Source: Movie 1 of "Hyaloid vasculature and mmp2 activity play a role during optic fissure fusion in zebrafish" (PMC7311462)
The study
The authors examine how the optic fissure, a gap in the ventral side of the developing retina, closes in zebrafish embryos. They compare normal embryos with the pax2a noi mutant, a model of coloboma (failed fissure closure), and look at the hyaloid vasculature, the temporary blood vessels of the embryonic eye.

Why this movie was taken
It is the wild-type reference for the mutant film. A living, anaesthetised Tg[kdrl:mCherry] embryo was imaged by confocal microscopy in the region of the optic fissure. Red is mCherry, which marks vascular endothelial cells; other tissue is unlabelled. Single panel. Stated period 24-30 hours post fertilisation; z-stacks 75 µm thick (2.5 µm steps) every 10 min, reconstructed in 3D. No clock, scale bar or outline of the fissure is visible in the frames seen.

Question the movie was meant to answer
What do the mCherry-labelled cells in the optic fissure region do over these six hours, and how many are seen there?

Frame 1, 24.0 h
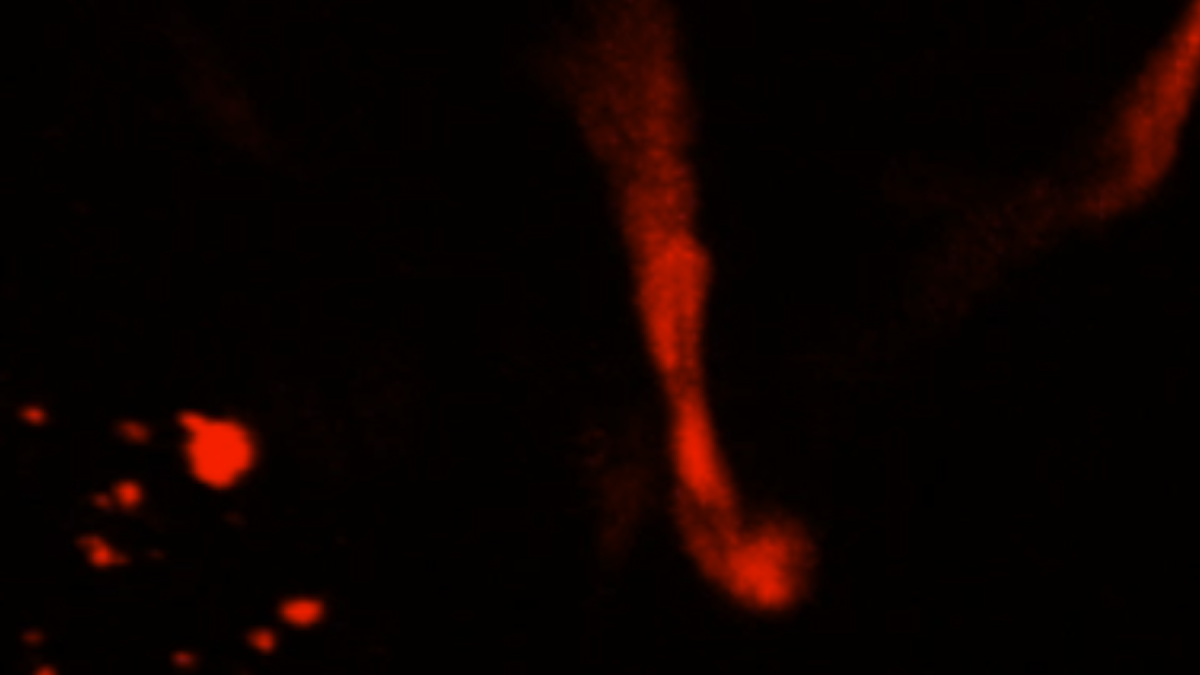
Endothelial cells have already formed a continuous cord in the region of the optic fissure, probably the early hyaloid vessel growing toward the space behind the lens. In zebrafish, the fissure is a temporary ventral groove in the optic cup, lined by two retinal margins that are still apart at this age. Both an optic artery and an optic vein enter the eye through it (PMC5405983) and assemble the hyaloid vasculature behind the lens. Later the margins meet, lose their basement membrane and fuse, starting between artery and vein and so separating them (PMC7215994). Fish lacking early hyaloid vessels lose that basement membrane late but do lose it (PMC7215994), so these cells probably help closure without being essential. The kdrl promoter drives mCherry in endothelium, so retina, lens and fissure margins are unseen.

The cord narrows from a broad, dimmer stretch to a slender one and bends sideways into a rounded bulb, which could be a leading cell or a vessel turning in depth. Two elongated brighter bodies and the bulb suggest at least three cells, but without a nuclear label this count is tentative, and a lumen cannot be established. A separate labelled strand nearby is probably another periocular vessel. The scattered compact spots lack endothelial shape and may be cell fragments or autofluorescence. Migration and cell addition remain to be tested.

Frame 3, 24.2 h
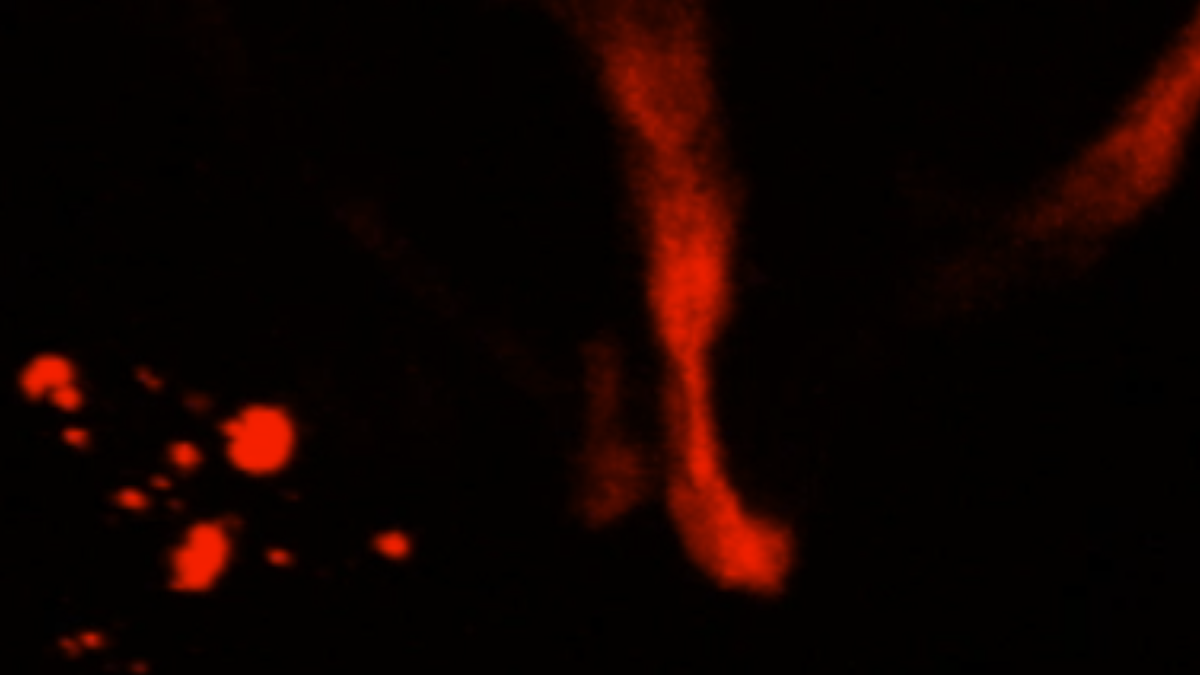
The endothelial cells remain joined in one cord and are changing shape along it, with no clear advance of the tip. The upper cell body has become broader and brighter, while the lower elongated body now blends into the terminal bulb, which has become a compact, angled foot. The foot has also swung slightly inward, so the cord's end is less bent. This would fit cells sliding or redistributing cytoplasm along a shared path, but a small rotation of the eye could also straighten the bend and merge bodies lying at different depths.

Beside the slender stretch, a faint patch already present has resolved into a dim, elongated body, possibly a further endothelial cell or a deeper vessel branch. No visible bridge joins it to the cord, so it is a candidate for later recruitment, and its brightening may only reflect a change in depth. The neighbouring periocular strand is also more visible nearer the cord. The non-endothelial spots have moved unequally and much farther than the cord, and large new ones have appeared, so they behave as a separate, mobile population rather than as landmarks for tissue drift. The tentative minimum of three cells stands.

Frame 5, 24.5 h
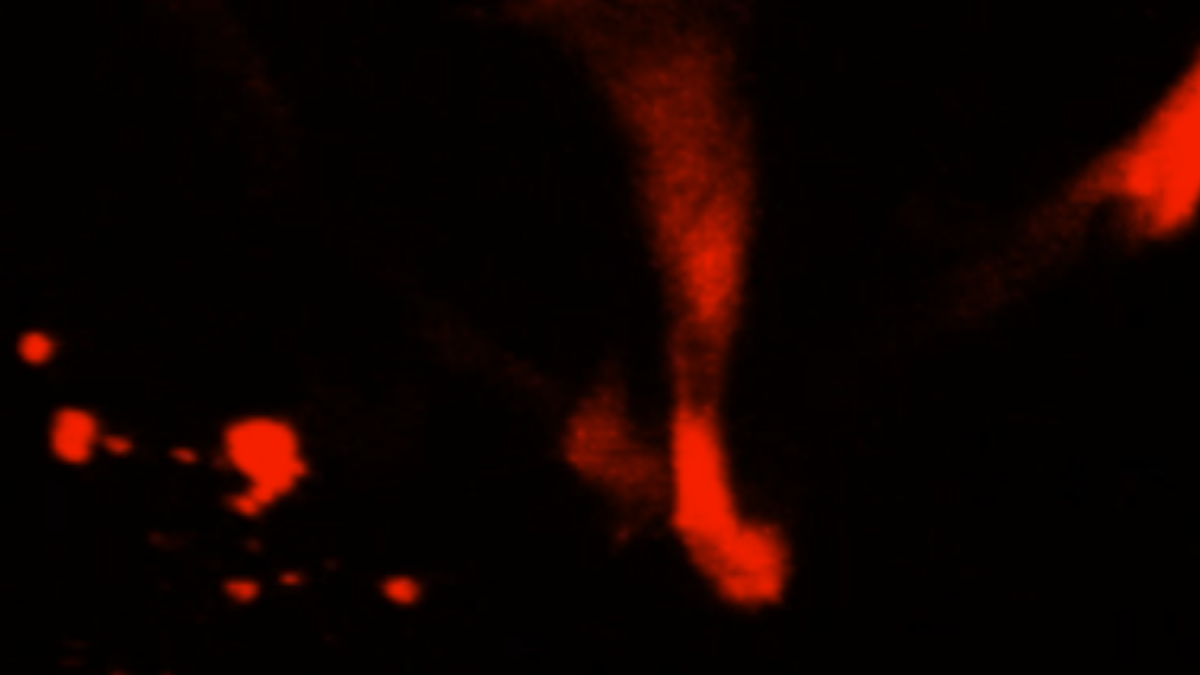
The endothelial cord is rearranging its cells while its foot gradually swings into line and makes no outward advance. Just above the foot, the formerly slender stretch now holds a bright, elongated body, clearly set apart from the foot, while a short, dim neck separates it from the broader upper body. This fits a cell sliding distally or shifting its cytoplasm along the cord, but a cell rotating into better view would look similar. The cord still supports at least three cells, with no division seen.

The neighbouring candidate cell has changed from a thin upright body to a compact, irregular one whose faint edge now reaches nearly to the cord. It may be extending a protrusion to join, though overlap at different depths could mimic contact. A very faint strand leads toward its other side, so it could belong to a deeper vessel rather than be a lone cell.

A much brighter endothelial body has appeared in the periocular strand, still well away from the cord. The non-endothelial spots continue to move independently of the vessels.

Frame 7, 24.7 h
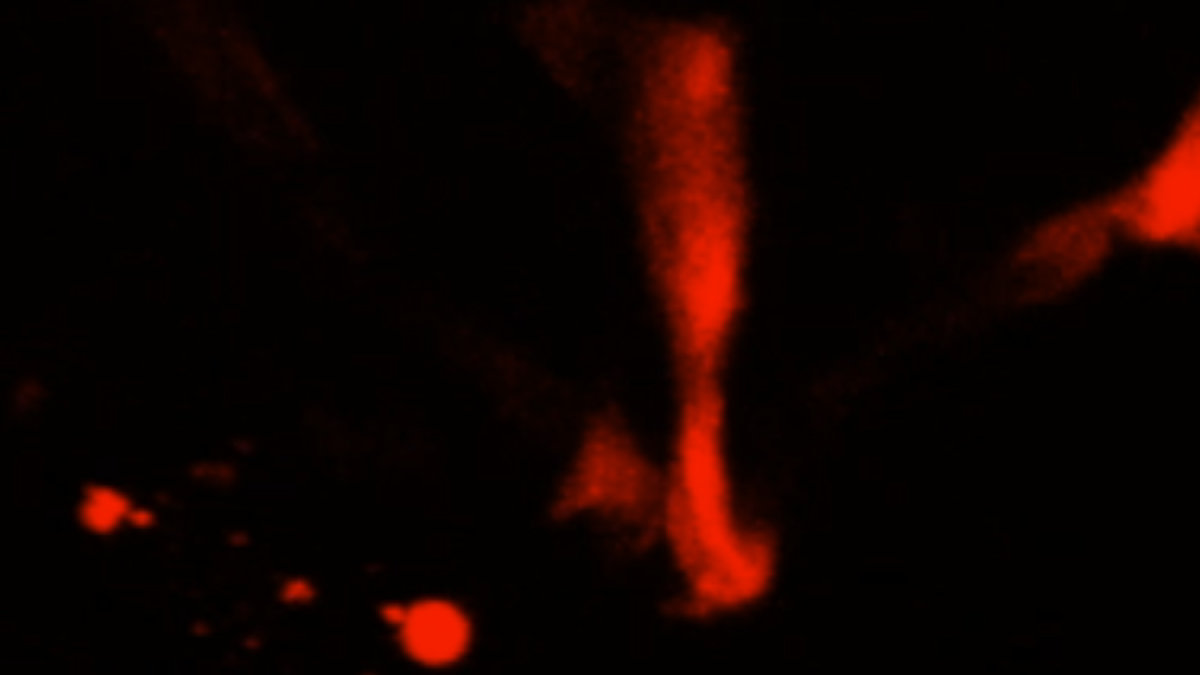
The endothelial cord is straightening and evening out along its length, as the foot swings into line beneath it without extending farther. The bend of the foot away from the cord's axis is now only about a quarter of what it was at the start, which could reflect tension along the cord or rotation of the eye. The dim neck has filled with mCherry, linking the upper body to the lower one, which now curves smoothly into the foot. Cells may be stretching over one another, although rotation could also produce this. Because lower body and foot are no longer distinct, they may be one bent cell, so my minimum of three cells was too firm. A new bright patch at the cord's upper end could be another cell entering from the source vessel.

The foot now has a faint, short projection toward the candidate cell, perhaps a probing protrusion. That neighbour has become triangular, with one point facing away from the cord, and still nearly touches it without a proven junction. The faint strand behind it is longer, favouring a deeper vessel. On the opposite side, a dim endothelial body and thin thread now extend from the periocular strand toward the cord, probably sprouting but not joined to it.

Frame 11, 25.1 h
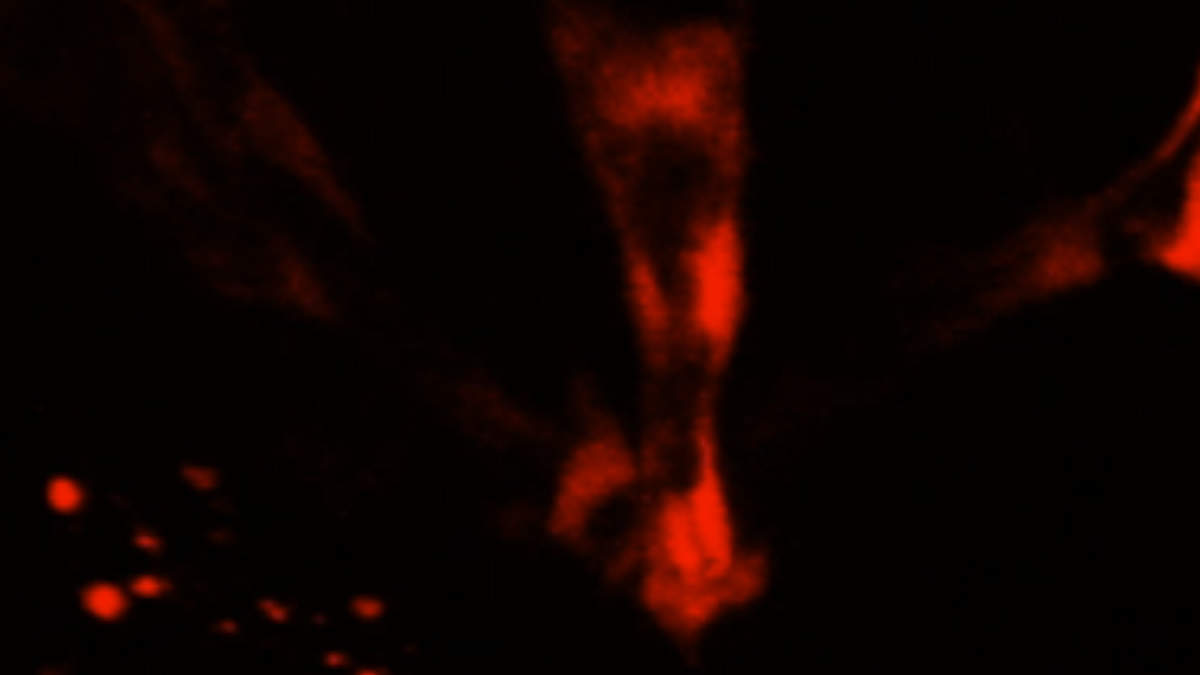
The endothelial cord now shows two labelled walls around a dark core, as it would if it were hollowing into a tube. Its neck dimmed first; then, within one imaging step, the broad upper stretch opened, and the neck thinned to a narrow bright strand beside a dim one. In zebrafish, circulation begins at about this age, and blood pressure could help inflate a lumen, but no flow is visible. Gaps opened in the cord, the neighbouring cell and the opposite periocular strand in the same step, and their detail sharpened together. A change in viewing depth therefore probably contributed. Two vessels side by side, such as the optic artery and vein that enter together (PMC5405983), or cells pulling apart would also look like this.

The foot, now almost in line with the cord, resolves into two parallel bodies above a ragged base with a small point, probably a protrusion, so my idea of a single bent cell looks weaker. The walls cannot be counted as cells, since one cell can wrap a lumen.

The candidate cell has become an arch, its faint lower limb reaching toward the foot around a dark space, perhaps making a loop. Fainter strands behind it are clearer, supporting a deeper vessel. From the opposite periocular strand, a very faint, patchy thread now spans most of the gap to the cord, but no junction is proven.

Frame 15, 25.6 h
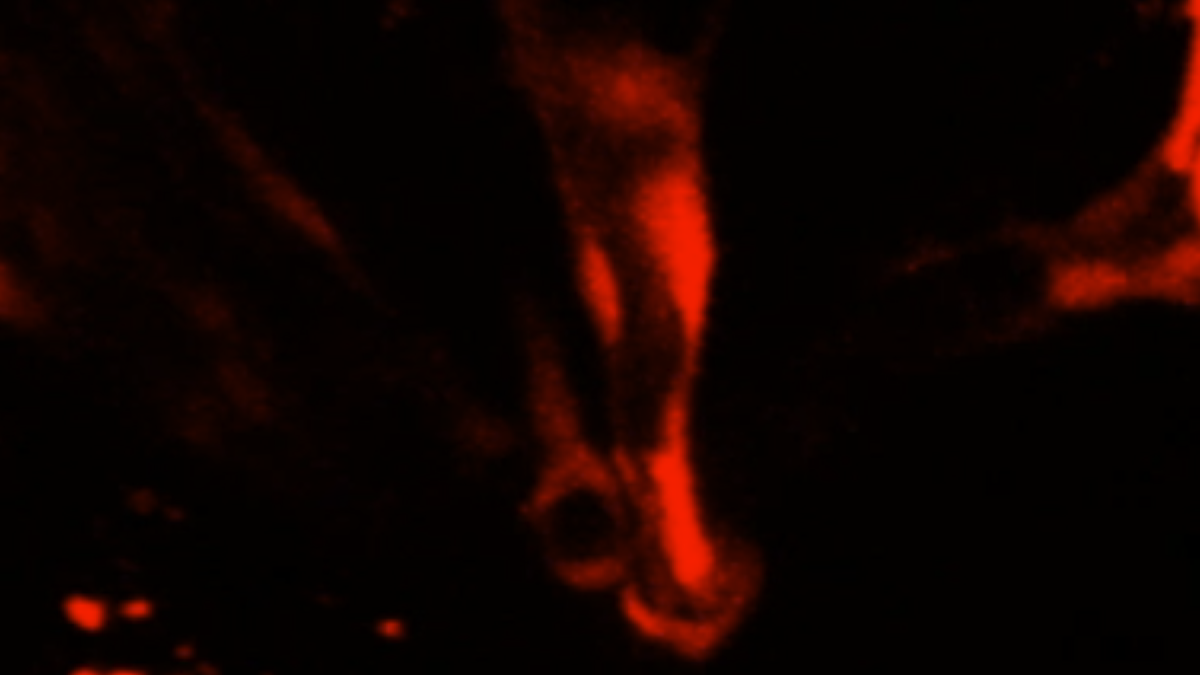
The endothelial cord is extending its tube-like form toward the tip, while its neighbour closes a small ring. Labelled walls still flank the dark core after two further imaging steps, and a thin second wall now runs through the neck almost to the foot. This persistence favours a lumen, or two strands running side by side, over a brief gap, although no flow is visible. One wall's bright body first thinned, then lengthened and thickened, probably as cytoplasm or the cell itself shifted along the vessel.

The foot rounded up, then opened into a curved rim around the lower body's end. It may be a tip cell spreading or a vessel bending in depth; net advance remains unclear. The former arch now encircles a dark hole and sends a tapered process back along the cord. Its rim nearly meets the foot, consistent with loop formation, but no junction is proven. The faint, patchy link to the deeper strand dimmed and then returned, so the neighbour may still belong to a deeper vessel.

The opposite periocular strand has thickened into a fork with faint prongs, still without a proven junction to the cord. Several bodies are distinct, but without nuclei they give no firm count, and no division is seen.

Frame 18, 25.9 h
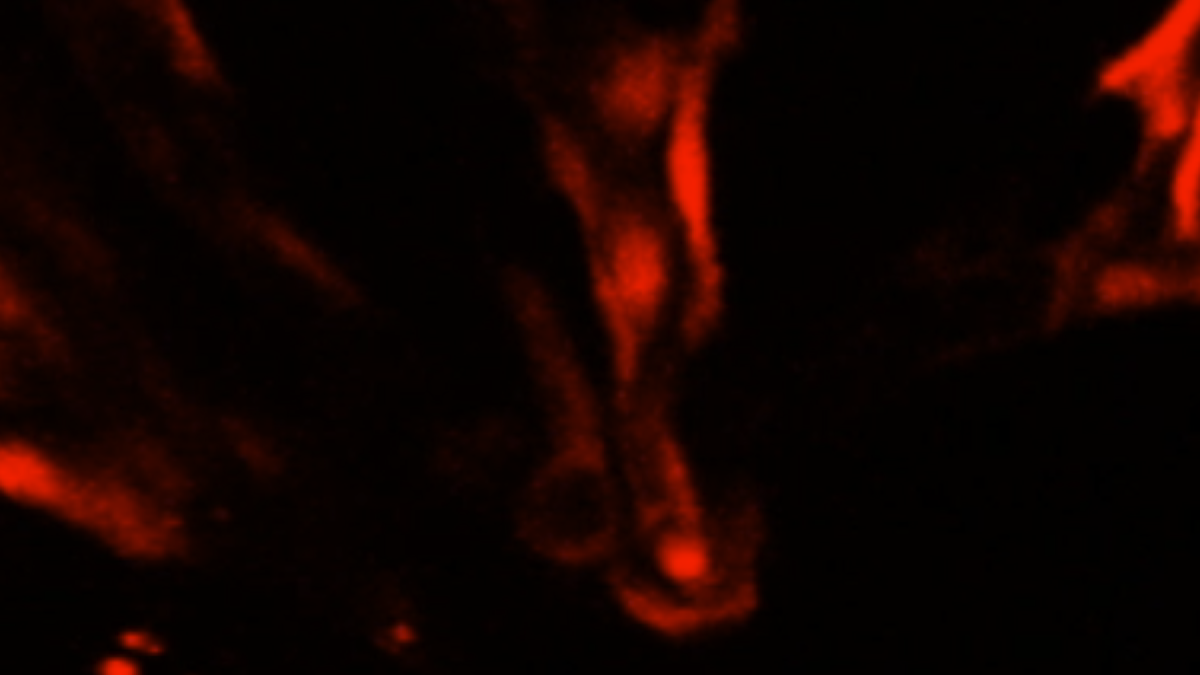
The endothelial cells are changing partners within the vessel rather than lengthening it. A bright body appeared across the lower end of the dark core, then settled against the opposite wall as a spindle tapering into the neck. Meanwhile the brighter wall cell became slender, and its lower end now stops bluntly without a visible link to the neck. The spindle is probably a cell sliding between the walls or lying across the tube's near or far face. Because it fills part of the core, my claim that the lumen was extending toward the tip now looks too confident.

The lower body has dimmed along its length, leaving a compact bulb. It may be rounding up, but no division is seen. The foot now cups that bulb without clear advance. The neighbouring ring persists while dimming, perhaps through depth, and still has no proven junction.

A bright endothelial body has entered on the ring's side, far from the cord, probably in another periocular vessel. The opposite strand shows a new branched body. Its upper prong has dimmed, but a faint lower thread still points toward the cord, so sprouting remains possible though no junction is seen.

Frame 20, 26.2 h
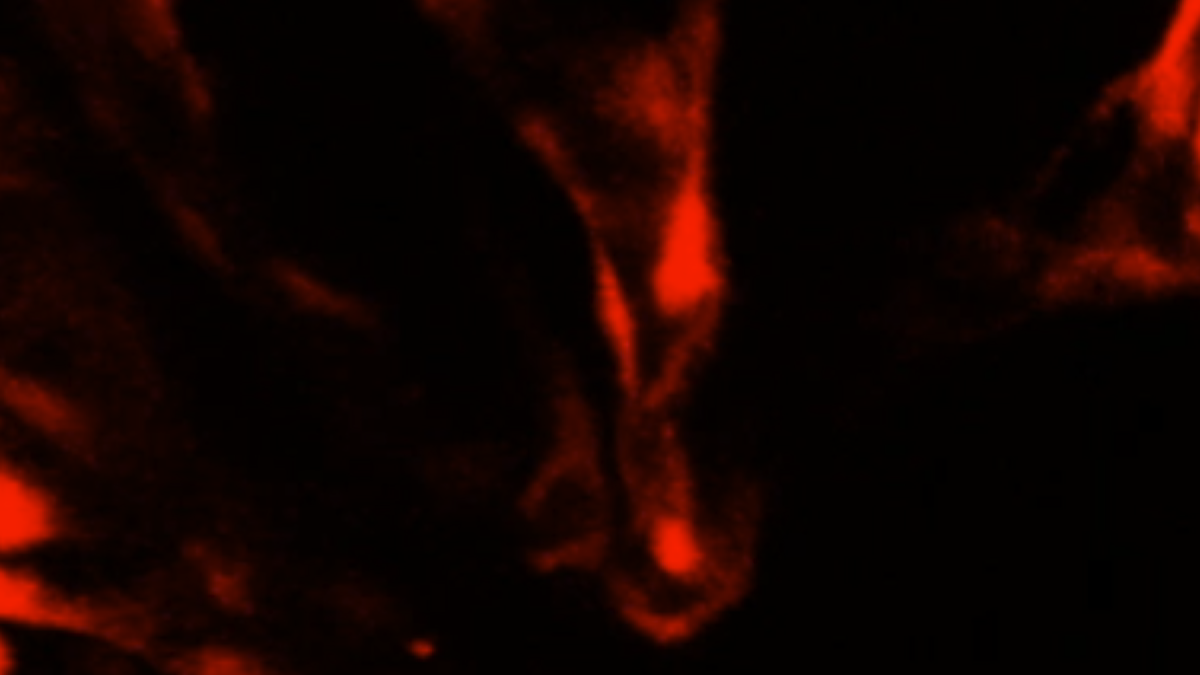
The endothelial cells are reopening the vessel's core and rejoining its two walls at the neck. In a single step, the spindle thinned against one wall, while the opposite wall gained a compact, bright body nearer the tip and a fine process that meets the spindle's end in a V. Because the foot and upper patch barely moved, whole-vessel drift is unlikely. The wall cell's body probably slid distally behind a leading process, though the spindle's bulk may instead have crossed over. The blunt break I described was therefore temporary, and a lumen above the neck is plausible again, but unproven without flow.

The terminal bulb has lengthened slightly without dividing, and the foot still cups it without clear advance. The neighbouring ring has lost its outer rim, leaving two pointed limbs, so my loop interpretation weakens; it may be a cell reshaping its protrusions. On the side opposite the ring, periocular cells now frame a gap with thin strands, still unjoined to the cord. No firm cell count follows.

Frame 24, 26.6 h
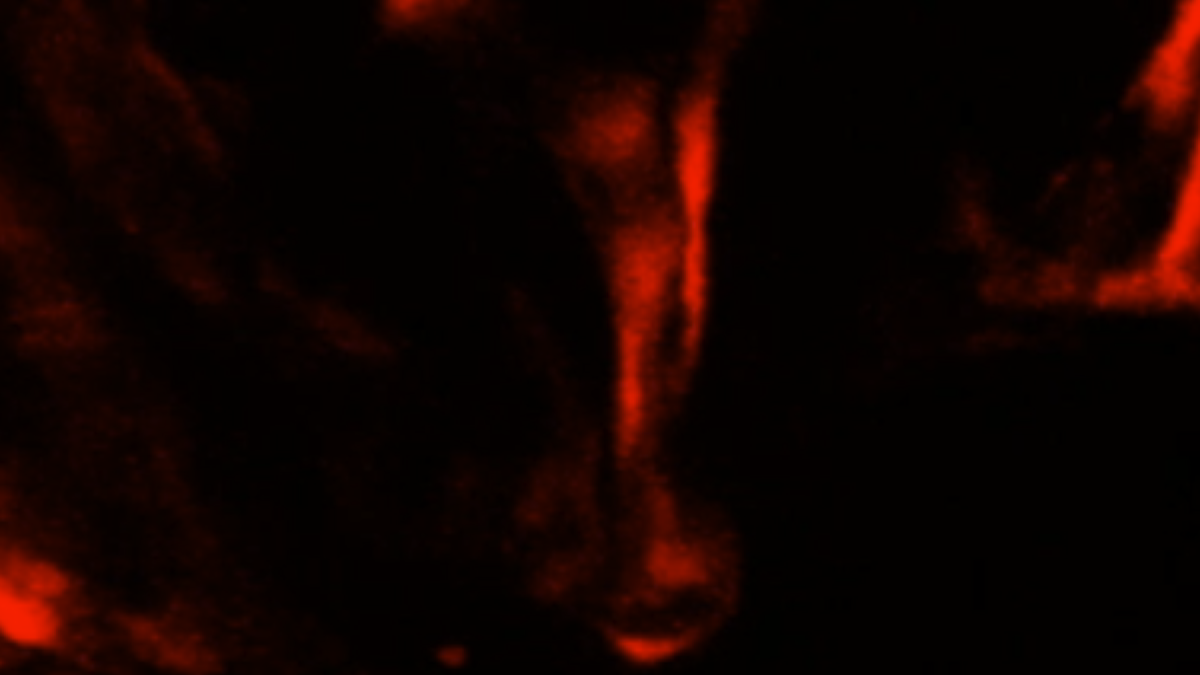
The endothelial cells are packing closer together and stretching along the vessel. In the first step, the compact wall body gave way to two: a spindle along the outer wall and a broader body nearer the neck, with two parallel strands running down to the bulb. Two overlapping cells probably slid apart. Division is an alternative worth keeping open, since one compact body became two, but no chromosomes or cleavage were seen. In the second step, the broader body merged with the opposite wall and tapered into the neck, while the outer spindle lengthened and now ends just above it.

The wide core has shrunk to a slit, so the lumen I called plausible again may have been a passing gap between cells.

The bulb has spread and dimmed. The foot's base brightened and shifted slightly farther out, too little to separate from drift. A small point on the foot toward the neighbouring cell came and went; that cell briefly regained its ring, then faded, still without a proven junction. The opposite periocular strand remains unjoined.

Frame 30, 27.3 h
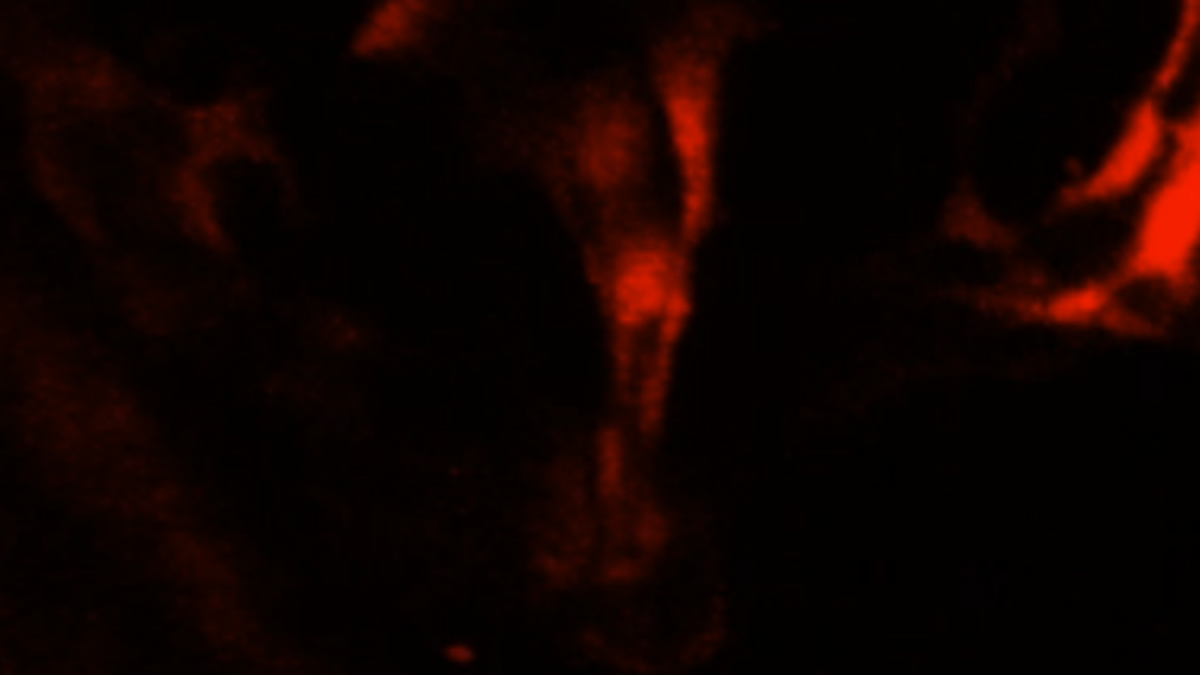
The endothelial cells are gathering at the neck while the vessel's tip fades. First, the long body on the inner wall (the wall facing the neighbouring cell) thinned to a small spindle near the tip, and a bright body appeared beside the outer wall. That body then became angular with a process running tipward, and finally rounded up across the neck above two fine parallel strands. The outer wall cell meanwhile drew its bulk back toward the source vessel. Cytoplasm or whole cells are probably shifting between walls; rounding can also precede division, as in other zebrafish endothelium (PMC4610218), but no daughters are visible.

The slit has closed around the rounded cell, and only a small dark gap remains nearer the source vessel, so these gaps still look transient rather than a proven lumen.

The foot has faded to a faint rim and the bulb has dimmed, perhaps through thinning or depth. The rim did not draw back but reached the edge of the imaged field, so whether the tip advanced or drifted cannot be told. The opposite periocular cells have brightened and now frame clearer gaps, arguing against general bleaching. Their tapered process points toward the cord but remains unjoined. No firm cell count follows.

